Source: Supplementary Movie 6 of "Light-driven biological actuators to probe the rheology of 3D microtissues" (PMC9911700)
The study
The authors embed NIH 3T3 fibroblasts in collagen I to form 3D microtissues held between flexible PDMS cantilevers. The cells carry an optogenetic probe (CRY2/CIBN) that recruits the RhoA activator ARHGEF11 to the membrane in blue light, to control contractility. Local light pulses are used to probe tissue mechanics.

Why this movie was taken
It shows an opto-RhoA microtissue suspended between four cantilevers (round structures at the corners), stimulated in its center at 40 s with a 200 µm diameter disc of blue light, drawn as a blue disc. Top left: brightfield. Top right: brightfield with displacement vectors from particle image velocimetry, coloured by size (0 to 2 µm). Bottom: maps of strain along x (εxx, left) and y (εyy, right), from -3% to +3%; negative means compression, positive means stretch, green is near zero. The printed clock runs from 00:00 to 15:00 (min:s), apparently about 20 s per frame. Scale bar 50 µm.

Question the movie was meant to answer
How does the tissue move and deform over time, and in which directions, when a disc at its center is stimulated?

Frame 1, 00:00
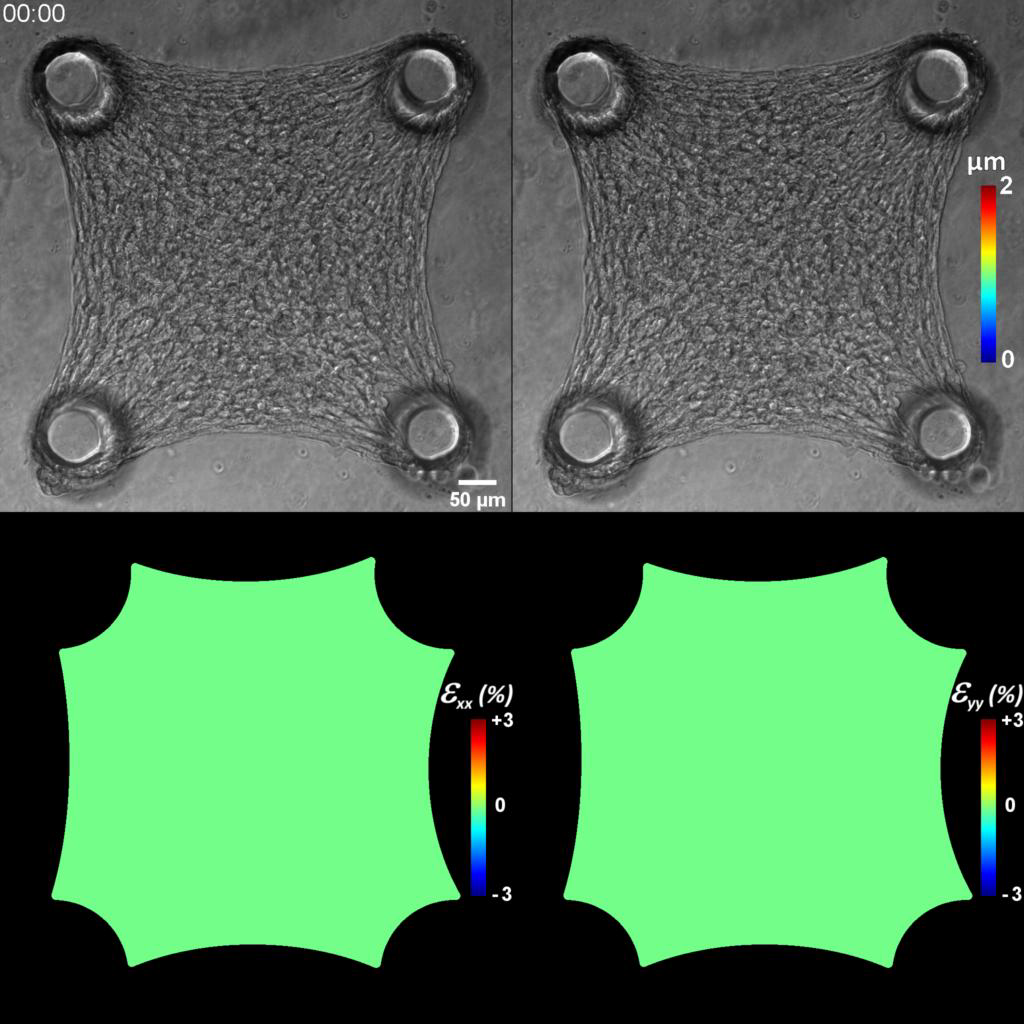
The fibroblasts and the collagen they have compacted form one continuous sheet slung between four flexible cantilevers, and it is already under tension before any light arrives. Its free edges bow inward between the posts, as expected when cells pull on a network pinned only at its corners. Along these edges and where the tissue fans into each post, cells and matrix run in long parallel strands, probably following the main lines of stress. The interior looks granular with no obvious common direction, which would fit more evenly shared tension there, although brightfield shows neither actin nor collagen directly.

Fibroblasts generate this resting pull with actomyosin, transmitted through adhesions to collagen and neighbouring cells. Blue light should make CRY2 bind membrane-anchored CIBN, bringing ARHGEF11 to the membrane to activate RhoA; through ROCK, RhoA is known to raise myosin activity and drive actin assembly. Stimulating only the central disc turns those cells into a local actuator, so the unlit surroundings will report how the tissue stretches, resists and transmits force.

Here, 40 s before stimulation, the tissue is at its baseline. The absent displacement vectors and uniform zero strain probably just mark this frame as the reference; they do not mean the tissue is free of stress.

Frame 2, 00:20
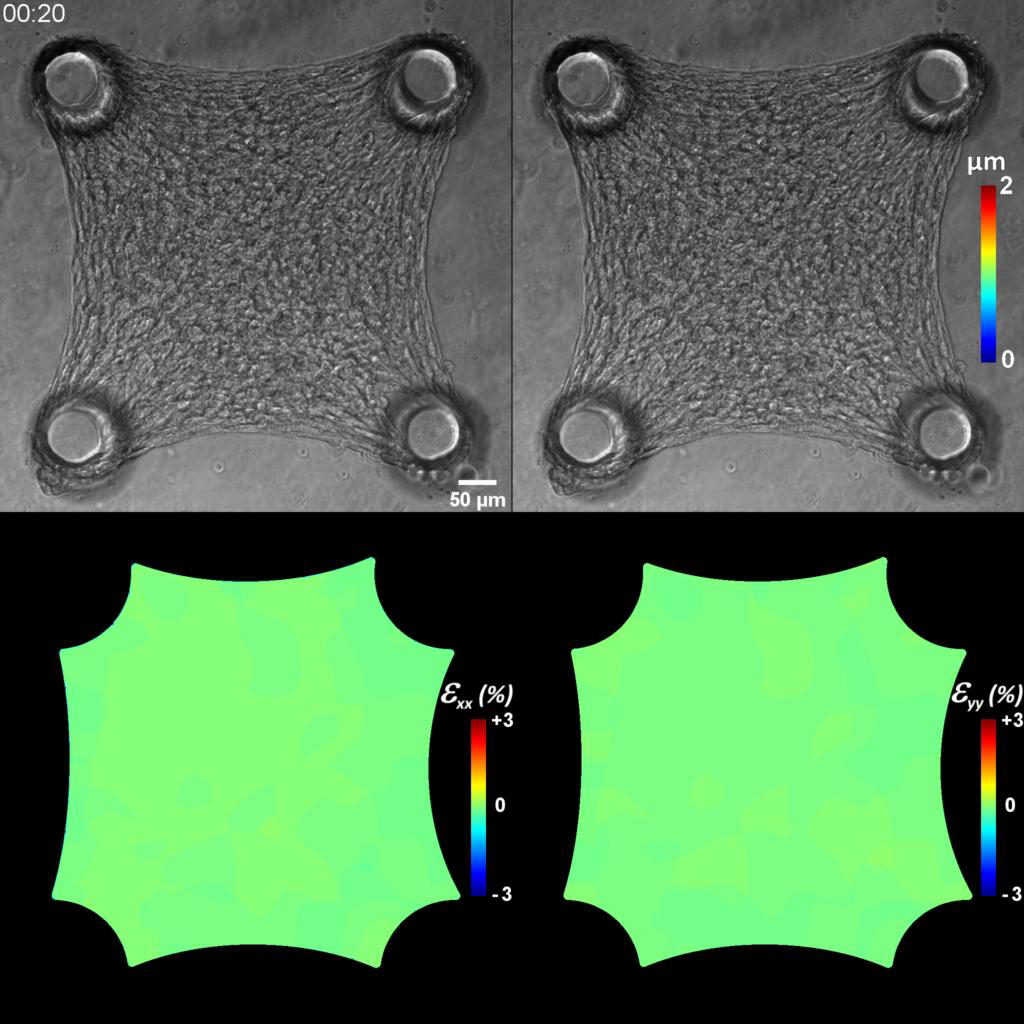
The tissue holds steady in the dark: over these 20 s the fibroblasts' pull and the resistance of the bent cantilevers stay in balance, with no visible shift of the posts, free edges or interior texture. Both strain maps now show faint, irregular patches very close to zero, with no focus on the central region that will be lit. They probably reflect tracking noise, perhaps with slight spontaneous cell movement, and are too weak to count as contraction. Their appearance supports the earlier reading that the perfectly uniform map at 00:00 was simply the reference.

A steady shape does not mean idle cells. Myosin motors probably keep cycling and adhesions keep turning over while the net force stays nearly constant. This brief baseline gives a small noise floor, so a response to light should stand out if it is larger than these patches and organised around the disc.

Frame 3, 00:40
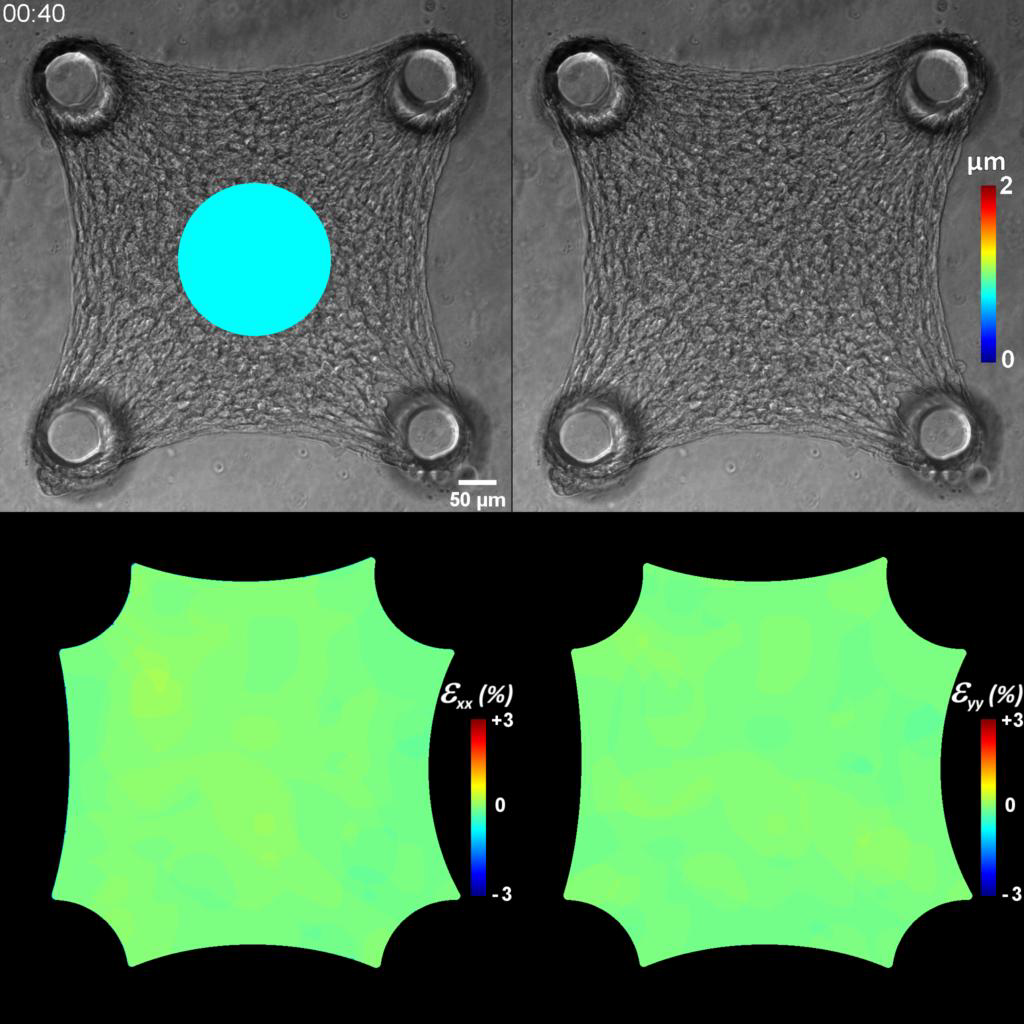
The fibroblasts in the central disc now receive blue light, but the tissue has not yet contracted. The posts and bowed edges hold their positions, the uncovered view shows the same interior texture, and no displacement vectors appear. Both strain maps have become slightly patchier, yet the faint stretch and compression are scattered across the sheet. The centre shows no compression, as a contracting disc would produce, so this is best read as the noise floor being a little higher than the previous frame suggested.

The delay is expected, because light switches on a signal rather than force itself. In other cells CRY2 binds CIBN within seconds, so ARHGEF11 is probably already gathering at the membranes of lit cells. RhoA must then load GTP, ROCK must raise myosin phosphorylation, and the motors must tighten actin against collagen, steps that usually take tens of seconds to minutes. Cells outside the disc should keep their baseline signalling, apart from any scattered light, and should move only when pulled.

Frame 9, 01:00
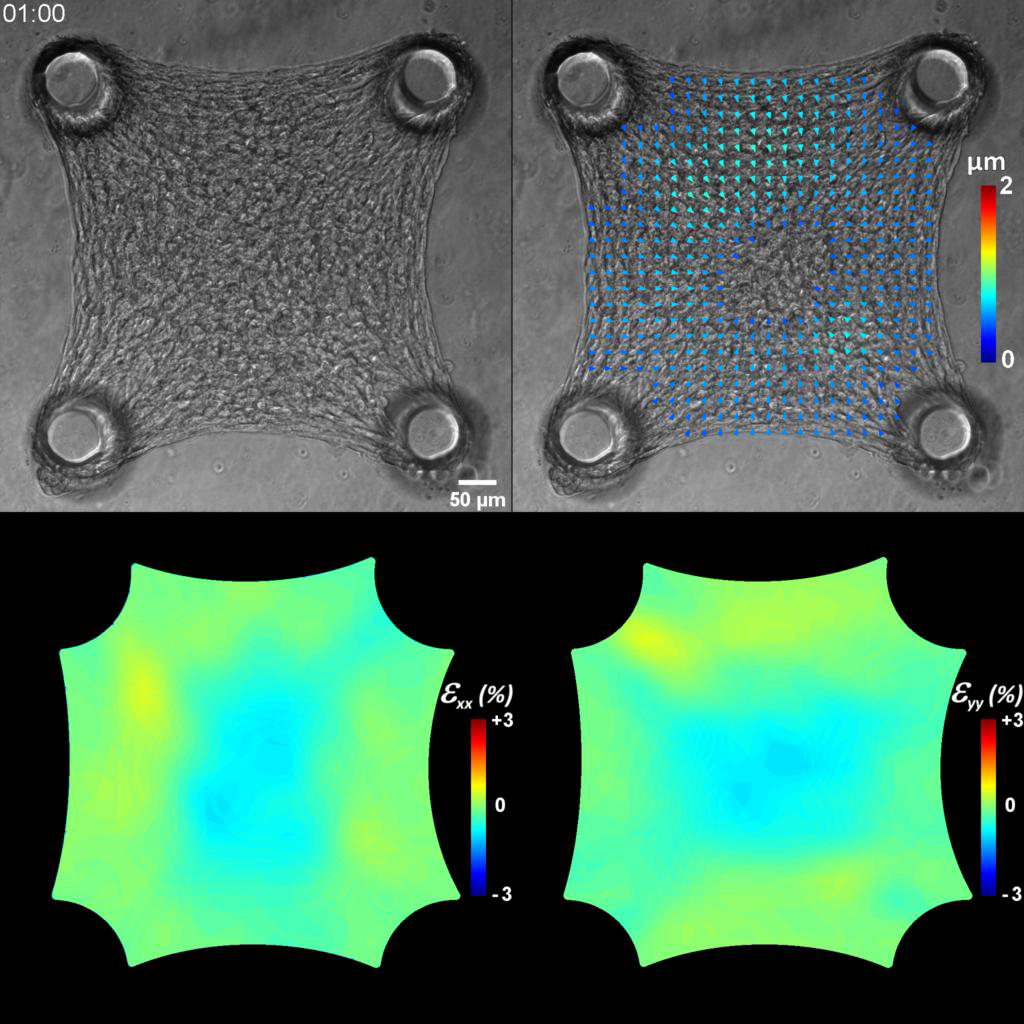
The lit fibroblasts have begun to contract within 20 s of the light appearing, and they are pulling the rest of the sheet inward. The centre is now shortened by about 0.8% along both x and y, well above the earlier noise, so this core tightens along both axes. Tissue on all sides moves toward it by roughly 0.5 to 1 µm, with little motion where the pulls converge.

Unlit tissue gives way: it stretches mildly along x on the two sides and along y above and below, as expected if it is drawn out passively. The free edges shift inward by about 0.6 µm and the four cantilevers bend inward by only about 0.2 µm, so force already crosses cells and collagen well beyond the disc and reaches the anchors. Displacement is larger above the disc, perhaps because stiffness or cell density is uneven.

The light is off, but CRY2–CIBN pairs persist for about 5 min in darkness in other cells [PMC5309899], so RhoA and myosin activity are probably still rising.

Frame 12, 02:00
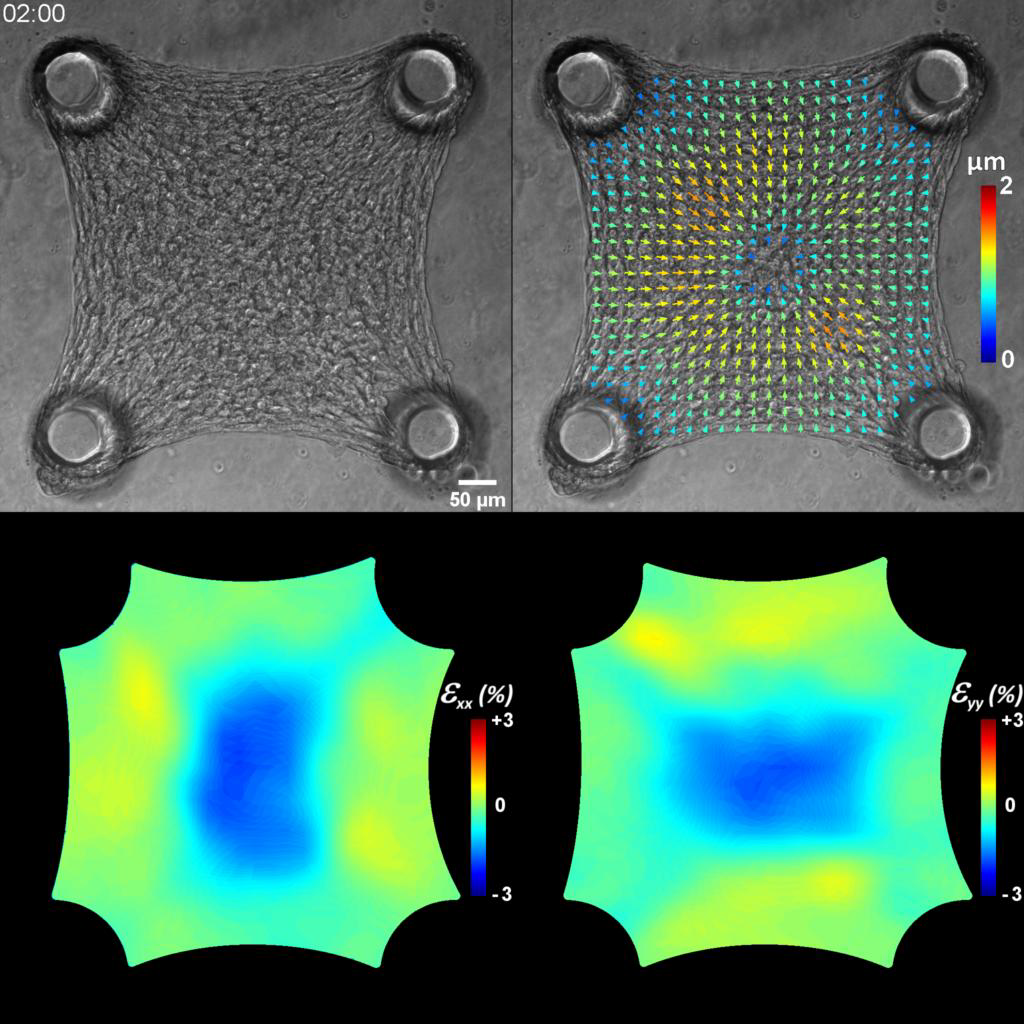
The lit fibroblasts keep tightening for a full minute, doubling the core's compression to about 1.5% along both x and y, with local maxima near 1.8%. The first 20 s after the pulse brought about 0.8%; the next steps add roughly 0.3, 0.3 and 0.2% each, so the tissue still shortens but well below its initial rate. RhoA signalling has therefore probably outlasted the pulse, while the slowing could mean that myosin activation is levelling off, that the stretched surroundings pull back harder, or both.

Tissue just outside the disc now moves fastest, around 1.5 µm inward, with motion fading toward the posts and vanishing where the pulls converge. The x-compressed zone extends above and below the disc, and the y-compressed zone to either side. This fits passive tissue drawn into a smaller circumference, squeezed around the disc while stretched toward it, without needing directional contraction by the cells. Outer stretch stays mild because the load is spread widely and the free edges give.

The bias above the disc noted earlier has weakened: the largest displacements now lie on opposite sides of the core along one diagonal, pointing to patchy stiffness or activation.

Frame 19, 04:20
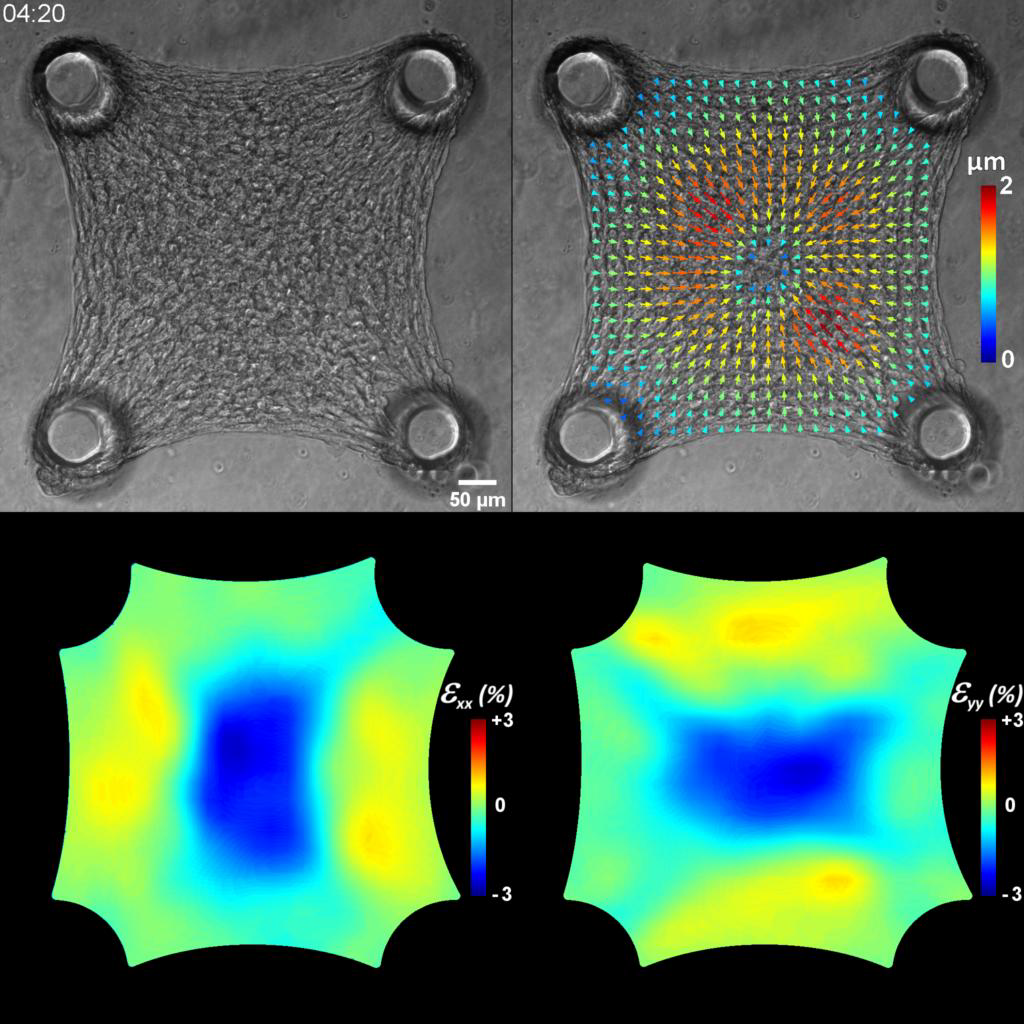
The contraction has reached its peak: most of the added shortening comes in the first 60 to 100 s, then the core levels off at about 2% on average along both x and y, with local maxima near 2.5%. The actomyosin pull of the lit fibroblasts is now almost balanced by the stretched tissue around them, whose stretch has risen to around 1% in places. Inward motion peaks near 2 µm around the core, while the cantilevers bend inward by only 0.2 to 0.3 µm, so most of the shortening is taken up within the sheet. The free edges reached their furthest inward, about 1.3 µm, around 02:20 to 03:00 and have just begun to ease back, ahead of the core.

The light pulse is long over. CRY2–CIBN pairs are probably already separating, with ARHGEF11 leaving the membrane, but myosin phosphorylation and assembled actin would lag behind, keeping tension high.

The compressed zone deepens without spreading, arguing against a relayed contraction in unlit cells. The two diagonal patches of largest motion persist, favouring stable differences in stiffness, fibre alignment or probe level over passing fluctuations.

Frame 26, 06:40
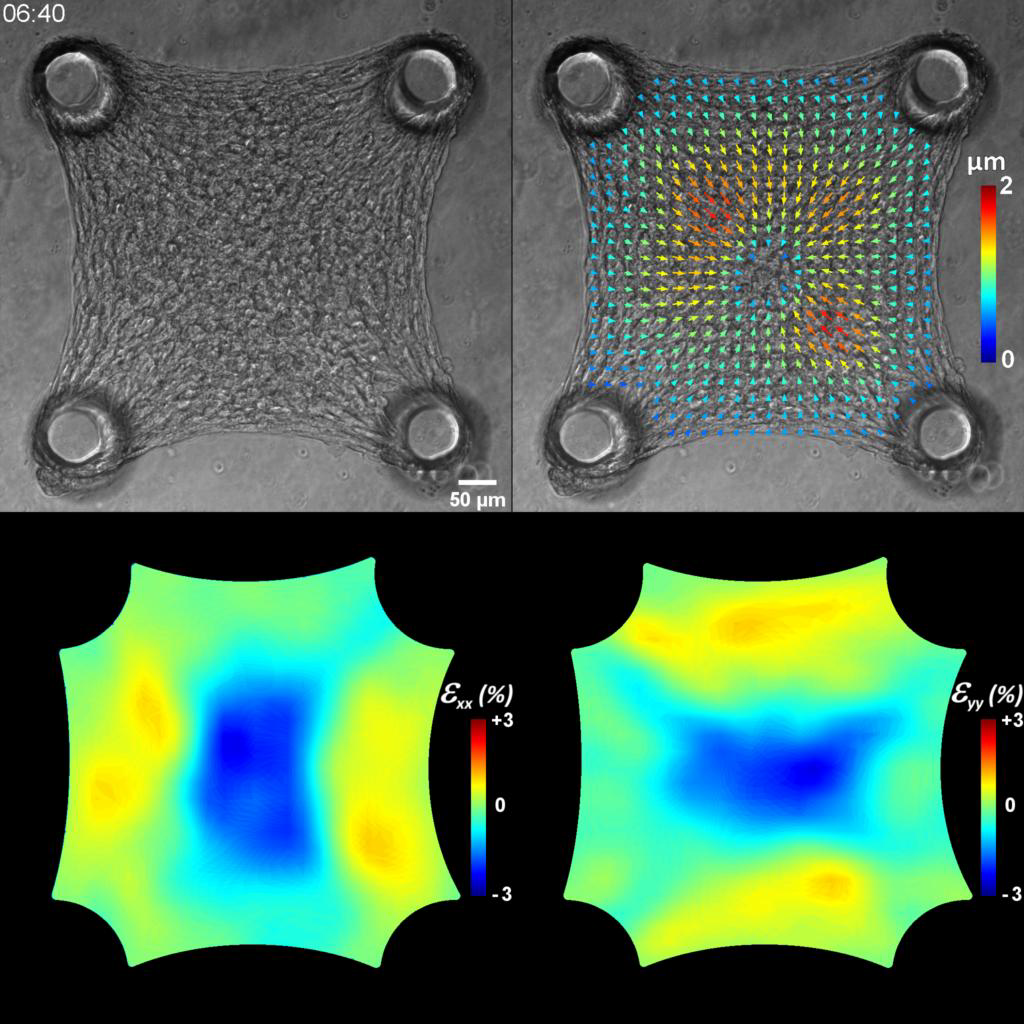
The contraction has passed its peak, and the tissue is starting to relax, far more slowly than it tightened. Inward motion holds near 2 µm until about 05:00, then eases to roughly 1.5 µm around the core, and the core's average compression weakens only slightly, from about 2.1 to 1.9% along x and from 1.95 to 1.7% along y. In the lit fibroblasts, CRY2–CIBN dissociation is probably letting RhoA activity fall, while myosin phosphatase gradually reduces motor activity. Vectors still point inward because they are measured from the resting state: the tissue is recoiling outward but has not returned to it.

The surroundings do not simply mirror this recovery. The free edges recoil faster than the core, losing over a quarter of their inward shift, from about 1.2 to 0.9 µm, while the stretched bands around the core still deepen slightly. A purely elastic sheet with a fading central pull should lose stretch in proportion. Viscous creep of the matrix and cells, or the edge strands' own tension drawing the bands outward, could explain the mismatch, though slow drift in cell activity is also possible.

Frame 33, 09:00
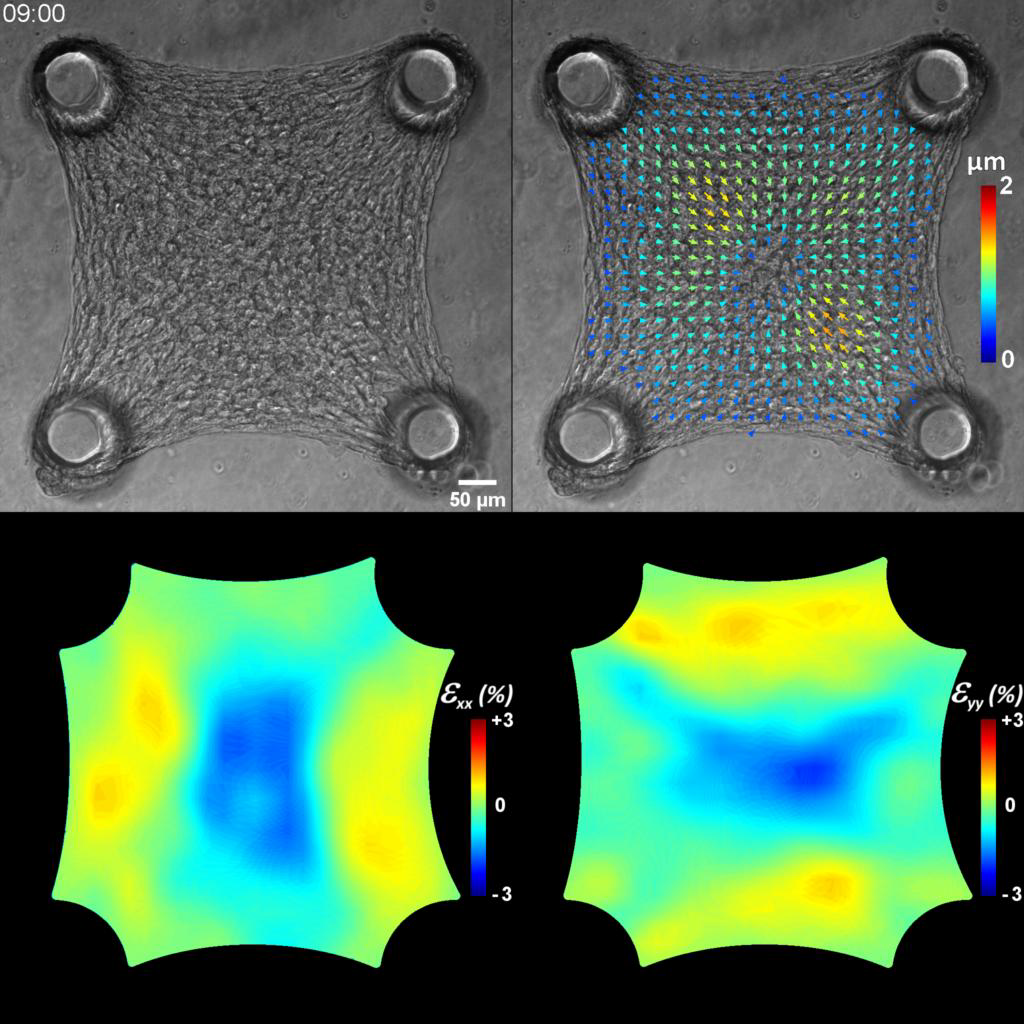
The lit core is still relaxing, at a steady, gradual pace, and it has not let go completely. Inward displacement around it falls from about 1.3–1.7 µm to roughly 0.9–1.4 µm, and compression eases by about half a percent along both axes. This slow release would fit RhoA signalling fading while myosin dephosphorylation and actin disassembly lag behind, though tissue viscosity could also slow the recoil.

The core does not relax evenly. One part loses its x-compression sooner, a spot to one side of the centre keeps the strongest y-compression, and the two diagonal patches remain the most displaced. Cells there may hold more residual contractility, or the matrix may recoil more slowly.

The free edges are closest to rest, with motion along parts of them now too small to draw. Because edges and inner tissue retreat outward by similar amounts, the stretched bands between them barely weaken. This supports the earlier idea of creep or edge tension, without separating either from spontaneous drift.

